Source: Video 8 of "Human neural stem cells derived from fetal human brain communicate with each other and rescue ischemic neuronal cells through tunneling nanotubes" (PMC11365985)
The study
The authors grow non-immortalized human neural stem cells (hNSCs) from fetal brain and ask whether they communicate through tunneling nanotubes (TNTs: long, thin, F-actin-containing membrane bridges between distant cells), and whether this matters for neuron-like cells after ischemia.

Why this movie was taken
It belongs to the healthy hNSC-hNSC co-culture experiments. Donor hNSCs were stained with MitoTracker Deep Red (red; membrane-potential-dependent, marks active mitochondria), washed, and mixed in direct contact with acceptor hNSCs stained with the membrane dye DiO (green). Red and green overlap appears yellow. Single panel, live time-lapse fluorescence on cultrex-coated glass at 37 °C. The printed clock runs 00:00 to 34:45; units are not given, but are probably min:s, or about 15 s per frame (the methods state 5-7 s for mitochondrial imaging). No scale bar. Identified from file order and the text; the caption says only "Video 8".

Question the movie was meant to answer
Where do the red-labelled mitochondria of donor cells go over time, relative to the green acceptor cells and any thin connections between them?

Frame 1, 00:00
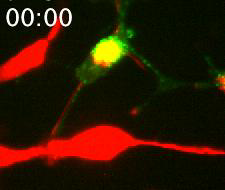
Human neural stem cells extend long processes and, as known from other cell types, can also build tunneling nanotubes: thin F-actin-containing membrane bridges that may carry organelles, mitochondria included, from one cytoplasm to another. This co-culture tests whether donor cells, whose polarized mitochondria hold MitoTracker, pass mitochondria to acceptor cells whose membranes carry DiO.

At the start, two elongated donors are so heavily loaded that their MitoTracker signal saturates and hides single mitochondria. A rounder DiO-labelled acceptor lies between them and is linked on several sides. A thin, straight bridge runs from its cell body to the lower donor's process, a much fainter DiO filament reaches toward the upper donor, and a branch extends to a neighbouring DiO-positive cell. Faint MitoTracker and DiO lie side by side along the lower bridge, so acceptor membrane probably contributes to it and mitochondria may already be inside. Actin is not labelled, and neither an open channel nor suspension above the glass can be judged here, so "nanotube" remains an inference.

The acceptor's cell body already contains strong MitoTracker signal, and weaker signal appears in its branches and in the neighbouring DiO-positive cell. Earlier transfer could explain this, but so could dye passing between cells, overlap or uptake of debris. In astrocyte-neuron co-cultures, MitoTracker dyes, Deep Red among them, label neuronal mitochondria without any mitochondrion crossing, within minutes for the best-followed dye [PMC13030966].

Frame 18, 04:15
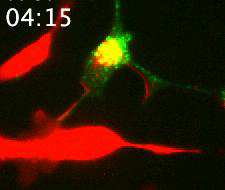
The donor and acceptor both remodel while the main bridge between them persists. The acceptor's much fainter filament toward the upper donor fades and is no longer visible by about 01:30, so only one of its two donor links clearly lasts. The lower donor probably is shifting its body along the glass: its long process on one side pulls in and tapers to a tip, while faint, ruffle- or bleb-like protrusions swell beside the bridge foot and on the opposite edge. The bridge shortens by about a third as the acceptor's lower edge advances and its donor attachment shifts.

Inside or along the bridge, MitoTracker redistributes from a thin, nearly continuous strand into two brighter pieces. One gathers at the acceptor end by about 02:00 and lies hooked at the cell's edge by 04:15, which suggests entry. The other brightens at the donor end from 02:45, then lengthens along the bridge. This is consistent with mitochondria moving toward the acceptor, but bridge shortening could also concentrate them, and no piece has been followed across.

The acceptor withdraws a twig of its side branch, and the MitoTracker-bearing tip of that twig is carried inward. A thread-like body, probably an elongated mitochondrion, lengthens from the soma and bends toward it; the two meet at about 03:45 and can no longer be told apart, by fusion or by overlap. The main branch keeps its link to the neighbouring cell, and DiO puncta travel outward along it.

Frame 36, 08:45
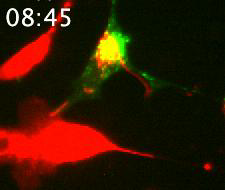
The bridge carries a MitoTracker-positive piece out toward the acceptor and back, rather than making a one-way delivery. The piece separates from the donor end by 06:00, moves along the bridge until it touches the acceptor-side piece at 06:45 to 07:00, and is back at the donor end by 07:30. The donor's edge and the acceptor-side piece shift far less during that minute and a half, so cell movement alone cannot explain the excursion; a motor-driven reversal is plausible. The contact could be brief mitochondrial fusion and fission, or simple overlap.

The acceptor meanwhile advances a DiO-positive cone down the bridge, past its own piece, which hardly moves and becomes compact. My earlier suggestion of entry therefore weakens: the advancing edge may have enclosed this piece.

Faster transport appears in the acceptor's own side branch. Soon after 04:15 a MitoTracker-positive body appears beyond the end of the thread-like mitochondrion and within about 30 s sits far out along the branch, where it stays, while DiO puncta move back and forth. The thread itself stays put.

The donor keeps drawing its tapered tail into the soma, absorbing the tail's swelling. A round MitoTracker-positive body trails behind on a faint thread, probably a bead on a retraction fibre.

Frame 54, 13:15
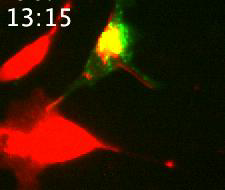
The acceptor loses its link to the neighbouring DiO-positive cell, then pulls away from the donor while the bridge stretches without breaking. Between 09:45 and 10:00 the thin outer part of its side branch lets go and disappears within one frame. The acceptor's soma jolts away from the branch at the same moment, so the branch had probably been under tension. From about 12:00 the soma moves away from the donor as well, MitoTracker signal extends into the process on its far side, and the DiO-positive cone thins to a strand. The donor rises to a peak at the bridge foot, again suggesting tension. In other cells, separation of touching cells can draw out nanotubes, but stretching does not prove an open channel.

No mitochondrial crossing is visible. The acceptor-side piece turns and moves back with the receding cone, the bridge piece stays near the donor, and the gap between them widens.

Inside the branch the thread-like mitochondrion swings out of the bend at about 09:15 and straightens along the shaft. The MitoTracker-positive body parked farther out runs back at 09:45 and reaches the thread's end by 10:00, just as the branch releases. The donor's bead moves inward with the shortening tail, keeping its distance from the tip, so the donor is probably reeling in an attached strand rather than leaving the bead behind.

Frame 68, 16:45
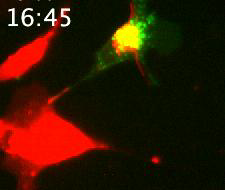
The acceptor now polarizes away from the donor and keeps stretching the bridge. A faint, smooth DiO-positive sheet grows on the side opposite the bridge from about 13:30. It narrows to a pointed tongue near 15:00, then broadens into a wide front and persists. It is probably an actin-driven lamellipodium: the bright DiO puncta stay out of it, and most blebs would have retracted by now. The soma follows, so the cone becomes its trailing end, and crawling probably supplies the pull on the bridge.

Mitochondria still do not visibly cross. The bridge piece lengthens slightly but stays at the donor foot, joined to the acceptor by a thinning DiO-positive strand. The acceptor-side piece rides back with the cone until 16:15, then is no longer distinct at 16:45; it may have left focus, moved or lost potential.

The side branch keeps its tip nearly fixed, probably anchored, while its base travels with the soma. Its mitochondrion shortens away from that tip, suggesting withdrawal toward the soma. The donor continues reeling in its tail and bead, while the protrusion beside the bridge foot rounds up.

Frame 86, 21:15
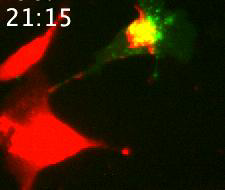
The bridge now carries a MitoTracker-positive piece toward the acceptor, the clearest such movement since it parked at the donor foot. It stays anchored there until about 19:45. The signal then separates into a dimmer remnant at the foot and a brighter distal piece, which by 21:15 nears the acceptor's DiO-positive cone. The distal piece moves away from the foot, so foot movement alone cannot explain this. Motor transport with fission is plausible, but stretching could also pull one mitochondrion apart, and entry is not shown.

MitoTracker reappears along the cone edge by 18:15 and later becomes a streak. If it is the earlier acceptor-side piece, a change of focus explains its disappearance better than lost potential.

The acceptor's sheet keeps advancing and the soma follows. Its branch mitochondrion withdraws almost to the soma by 17:45 but leaves a small, faint MitoTracker-positive body at the branch's anchored tip, as if the thread had divided; the branch thins but is not emptied. The donor's bead closes on the tail tip, quickly and then slowly, supporting active reeling-in.

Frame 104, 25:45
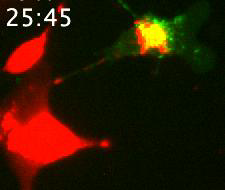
The bridge brings a MitoTracker-positive body to the narrow mouth of the acceptor's cone by 25:45, with a second body following. The two are separate from about 21:45, consistent with fission of the distal piece or with a second body leaving the foot. Since 20:30 the leading body has covered almost four times the distance that either the acceptor's soma or the donor-end remnant moved along the same axis. Passive stretching of a strand between those two could not carry it faster than its ends, so motor transport, or reeling of the strand's contents by the acceptor, is the better explanation. The leading body dims as it goes, and neither body is seen merging with the soma.

The donor-end remnant brightens and compacts, and now sits slightly beyond the donor's edge. Either a mitochondrion has moved into the bridge or the foot is pulling loose.

The acceptor's sheet splits into two lobes by 24:15, and DiO puncta, probably vesicles, enter one, suggesting competing fronts of protrusion. Behind them, MitoTracker withdraws from a process beyond the soma, leaving a DiO-positive thread. The side branch shrinks to a faint stub and the small MitoTracker body at its tip moves inward and fades, so the anchored tip has probably let go.

The lower donor's bead draws up to its tail tip but stays distinct, while the other donor shortens and rounds.

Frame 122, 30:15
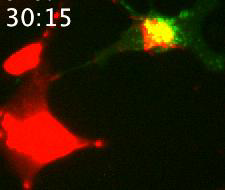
The acceptor keeps crawling away, but the bridge holds and its second MitoTracker-positive body catches up with the first. The leading body barely moves after 26:00 and dims, while DiO-positive membrane extends down the bridge past it from about 27:30. The trailing body, almost still until 28:00, then runs along the bridge and reaches the leading one by 29:30; from there they form a single, brighter body. In the phase-contrast record of the same field (the paper's Video 9), signal lies within the outline of the acceptor's cone from about 28:45. Enclosure by advancing membrane fits the leading body, whereas the trailing body must have moved along the bridge. The meeting could be fusion or overlap. By 30:15 the signal spreads into a weak streak reaching back toward the new mouth, so delivery to the soma remains unseen.

The donor-end remnant stays bright until 28:00, then dims and elongates within about 45 s as the donor's faint sheet spreads up to the bridge foot. This weakens my suggestion that the foot was pulling loose.

The acceptor's two frontal lobes extend apart around a concave edge, probably spanning weak adhesion under tension. MitoTracker-positive threads reach toward the lower lobe and the rear process, suggesting mitochondria redistribute within the cell.

Both donors withdraw processes, leaving MitoTracker-positive beads on thin strands, while the lower donor slowly draws in its earlier bead together with the tail.

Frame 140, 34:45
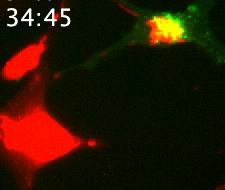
The bridge still spans the two cells at the end, but delivery of mitochondria remains unproven. Inside the acceptor's DiO-positive cone, a compact MitoTracker-positive body is distinct again by 32:30, about as strong as the joined body had been, then holds position. If it is the enclosed cargo, its earlier fading was probably focus or spreading, not lost potential. A second, fainter MitoTracker signal comes and goes toward the donor, at a DiO swelling on the bridge, from about 31:30. The joined cargo may therefore have parted again, one part nearer the soma and one back at the mouth. The swelling is consistent with acceptor membrane around that part; neither part visibly merges with the soma.

The donor's sheet narrows and recedes, leaving the donor-end remnant as a compact body beyond its edge, on the DiO strand. This revives my idea that the foot is loosening, although a faint link may remain.

The acceptor shows clearer mitochondrial movement internally: MitoTracker extends from the soma into its rear process and becomes a long thread farther out by 34:45, consistent with microtubule-based transport.

The lower donor's tail and bead recede together, the bead still distinct just beyond the tip, while the other donor's nearest bead joins its tapering tip.

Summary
Neural stem cells can stay joined by a thin membrane bridge while they crawl, and this pair does so throughout. At 00:00 a bridge carrying DiO and MitoTracker already links the acceptor to the lower donor, and the acceptor soma is already rich in MitoTracker. A fainter DiO filament toward the upper donor is lost by about 01:30. Until 08:45 the acceptor advances a cone of membrane down the bridge, and a MitoTracker-positive piece, probably a mitochondrion, moves out toward the acceptor and back (06:00 to 07:30). At 10:00 the acceptor's branch to a neighbouring cell lets go and its soma recoils. From about 12:00 it pulls away from the donor, spreading a probable lamellipodium from 13:30 that splits by 24:15. The bridge stretches but holds.

The piece at the donor foot divides from 19:45. One body reaches the acceptor's cone by 25:45, and a second, distinct from 21:45, joins it by 29:30, while acceptor membrane extends around them. A compact body, probably this cargo, is distinct inside the cone from 32:30 but never visibly joins the soma. Meanwhile the lower donor reels in its tail.

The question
The movie answers this partly. MitoTracker-positive bodies occupy the bridge, and two travel from the donor end to the acceptor's cone. Between 20:30 and 25:45 the leading one covers almost four times the distance moved by either the acceptor's soma or the donor-end remnant, so stretching alone does not explain it. Both then probably lie within acceptor membrane. Movement toward the acceptor is therefore shown, but arrival in its cytoplasm is not. A remnant stays near the donor end. No body is seen leaving the saturated donor soma, and the early excursion returns to its start. The acceptor's MitoTracker at 00:00 could reflect earlier transfer or dye alone, which in other neural co-cultures passes between cells without mitochondria [PMC13030966], so the bridge mitochondria could even be the acceptor's own. Actin and channel continuity were not tested; neuronal nanotubes elsewhere can be open or closed at their ends [PMC6341166].

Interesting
1. The acceptor may take cargo by extending its membrane around it: its cone passes a nearly stationary piece by 08:45 and again a parked body between 27:30 and 29:30. Moderately sure of the advance, unsure of enclosure. Test with three-dimensional imaging, genetically tagged donor mitochondria and correlative electron microscopy, which would also show whether the bridge is open-ended.

2. The acceptor's repolarization may follow a mechanical release. Its branch lets go of the neighbour at 10:00, the soma recoils within that half minute, the retreat from the donor starts at about 12:00 and the sheet appears from 13:30. Sure of the order and the recoil; causation is a guess from one cell. Test by laser-cutting such branches and timing the new front.

3. The donor draws a MitoTracker-positive bead toward its tail on a thin strand, visible by phase contrast in the paper's Video 9. The bead comes up to the tail tip by about 25:45 but stays distinct to the end. This could recover mitochondria from a retracting process instead of shedding them. Fairly sure of the movement, unsure of the contents. Test with membrane and matrix markers, and myosin II inhibition.

